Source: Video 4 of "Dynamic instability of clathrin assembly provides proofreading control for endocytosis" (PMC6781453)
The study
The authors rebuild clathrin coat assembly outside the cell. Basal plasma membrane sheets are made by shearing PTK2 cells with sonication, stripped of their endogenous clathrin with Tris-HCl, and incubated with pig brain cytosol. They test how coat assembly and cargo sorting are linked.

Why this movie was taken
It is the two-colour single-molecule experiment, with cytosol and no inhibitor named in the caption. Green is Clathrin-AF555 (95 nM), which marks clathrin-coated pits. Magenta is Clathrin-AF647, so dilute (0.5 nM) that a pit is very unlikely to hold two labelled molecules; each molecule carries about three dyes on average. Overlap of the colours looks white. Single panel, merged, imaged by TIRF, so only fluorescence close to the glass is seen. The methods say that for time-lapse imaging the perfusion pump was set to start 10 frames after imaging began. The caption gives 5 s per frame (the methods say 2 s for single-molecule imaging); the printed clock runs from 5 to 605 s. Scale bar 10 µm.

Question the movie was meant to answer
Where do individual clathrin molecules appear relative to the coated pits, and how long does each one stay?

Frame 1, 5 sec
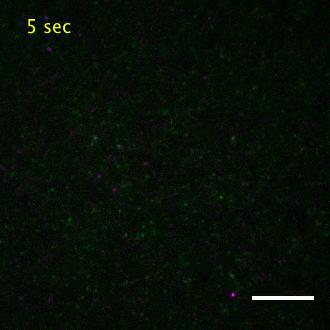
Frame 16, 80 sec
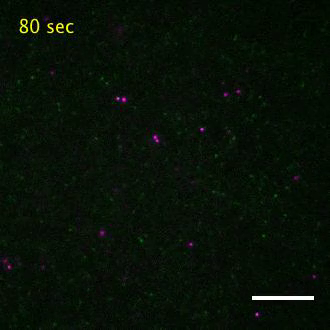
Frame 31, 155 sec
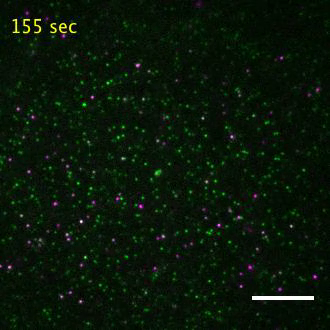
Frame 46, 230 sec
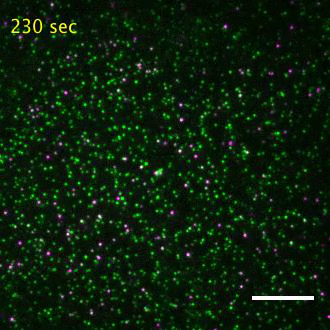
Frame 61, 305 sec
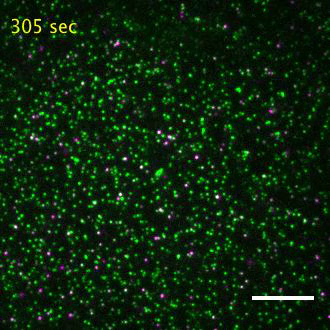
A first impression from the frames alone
The first single clathrins land in close pairs, and at least one pair marks two neighbouring coats. Seen: at 80 s only about a dozen AF647 spots are present, yet two tight pairs lie roughly 0.5 to 0.9 µm apart, and others are little more than a micrometre apart. Rough estimate from the scale bar: about a dozen random points in a field about 53 µm wide should give about 0.1 pair closer than 1 µm. In the upper pair one member already has AF555 at 80 s and loses its AF647 by 90 s. By 105 to 140 s both sites carry AF555 coats beside each other. Inference: nucleation may start in submicrometre membrane domains (PI(4,5)P2, cargo or residual adaptor clusters) that seed several coats almost together. Alternatives are a small clathrin oligomer delivered to one place, or landing confined to part of the sheet.

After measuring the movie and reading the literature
First clathrin pairs look like chance neighbours
In one recording, two pairs of labelled clathrin molecules land under a micrometre apart among the first 21 arrivals, but the excess is not significant once 93 arrivals are counted, and the order in which coats appear does not show that they are seeded in small clusters.

The question is whether clathrin coats on a stripped membrane sheet are seeded in clusters. The tests that would settle it, first landings on many sheets and a map of adaptor or lipid beforehand, cannot be run on these movies. What follows describes one field.

The two pairs are real. Video 3 is the AF647 channel of this same recording and shows both. The lower two molecules are first seen in the same frame, about 0.66 µm apart, and keep that gap for 50 s. One fades in steps and is gone by 130 s while the other remains, so they are not one small particle. The upper two arrive 5 s apart, 0.95 µm from each other; the left is present in a single frame. Both upper sites grow coats; of the lower two, one clearly does. The AF555 reported at the upper left site at 80 s is mostly crosstalk.

Is this more than chance? In the first frames, nominally yes: among 21 landings, two pairs under 1 µm against 0.21 expected, four under 1.5 µm against 0.50. Other thresholds also give low p values, down to 0.001, and this is the most paired of 35 successive blocks. These tests overlap and were chosen after the pairs were noticed. Persistent molecules leave one close pair (p=0.076). One looser pair may be one molecule that moved. By 125 s there are 7 close pairs among 93 landings against 4.1 (p=0.13), and 2 among 49 persistent ones against 1.1. Pairing of 10% of landings would almost surely have been seen; 5% might not.

Coats give a second, indirect test. In this field the first 20 to 200 of 1,002 coats are not clustered by start time. Video 1's two sheets show no consistent early clustering, with two isolated low p values among many tests. An initially strong Video 1 signal was an analysis error. Mature coats have a median nearest neighbour at 0.95 µm, so adjacent coats at that distance are ordinary.

I read the pairs as chance neighbours among few first events, about 70%. An effect confined to the first seconds is not excluded.

The paper studies turnover and cargo sorting; I found no spatial analysis of landings in its text, figures or supplement. In live BSC1 cells new pits likewise arise at uncorrelated positions, while other cells show hot spots. FCHo2 does favour PI(4,5)P2-rich domains on membrane sheets, so the domain idea is reasonable, but this movie does not support it.

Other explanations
1. Submicrometre nucleation domains (PI(4,5)P2, cargo, residual adaptor). For: the first-frame excess and the scattered p values listed as against chance. Against: not significant by frame 25; coat starts not clustered here and not consistently in Video 1. Domains were not imaged. Pairing of about 10% of landings is unlikely; 5% or less, or only the first seconds, is not excluded. About 10%.

2. One clathrin oligomer or aggregate delivered to one place. For: lower pair arrives in one frame with similar brightness. Against: a 0.66 µm gap exceeds a triskelion or cage (established knowledge), the sites lose signal separately, upper members arrive 5 s apart. An aggregate breaking on arrival remains possible for the lower pair. About 8%.

3. Early landings confined to part of the sheet or shaped by the perfusion front. Against sheet shape: late positions as null give nearly the same expectation (0.27 vs 0.21 pairs). A transient flow pattern was not tested. About 9%.

4. Moving or blinking molecules counted twice. For: the upper-right loose pair and single-frame spots. Cannot explain the two tight pairs, whose members coexist in one frame. About 3% as sole cause.

5. Image artefact. Excluded for the spots: both pairs are in monochrome Video 3. It accounts for most of the 80 s AF555 signal.

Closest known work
Nearest opened: PMC2731173 (by keyword). In BSC1 cells new pits appear at positions uncorrelated with previous events and hot spots are rare or absent; on adherent surfaces of Swiss 3T3 cells and astrocytes a subset form sequentially at hot spots with initiation sites <500 nm apart. Same: random versus clustered initiation. Differs: live cells, successive whole pits at one unresolved spot, not single triskelia on stripped sheets. What is left as new: nothing established; my result is in line with its random case in a cell-free setting.
PMC8798043 (opened by keyword): FCHo2 is preferentially recruited to PI(4,5)P2-enriched domains, often with TfR, on plasma membrane sheets. Differs: FCHo2, not clathrin landings.
PMC9054013 (abstract only): FCHO marks CCP initiation sites in live cells.
Ehrlich 2004 and Gaidarov 1999 were seen only as references in PMC2731173. Searches for a hotspot-organisation paper did not return one.

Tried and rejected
- Video 3 as a replicate: rejected, same field.
- A first Video 1 test gave strong early clustering (p near 0). Rejected: clipped background set the threshold to zero, starts piled up at frame 11, and two sheets of different density were pooled. Redone per sheet with local permutation, no consistent clustering; the two leftover low p values are listed under evidence against.
- Fewer-than-expected close pairs among the first ~200 coats (p up to 1.0 in Video 1 main, 0.99 in Video 4) may be real spacing or detection exclusion; not pursued.
- Later close simultaneous AF647 landings are fewer than expected in some tests. Pairs below about 0.6 µm are partly missed, and this also lowers sensitivity to clustering at that scale.
- A printing loop crashed in a check after the needed rows had printed.
- The two-Gaussian fit of the upper pair is meaningful only in frame 16.

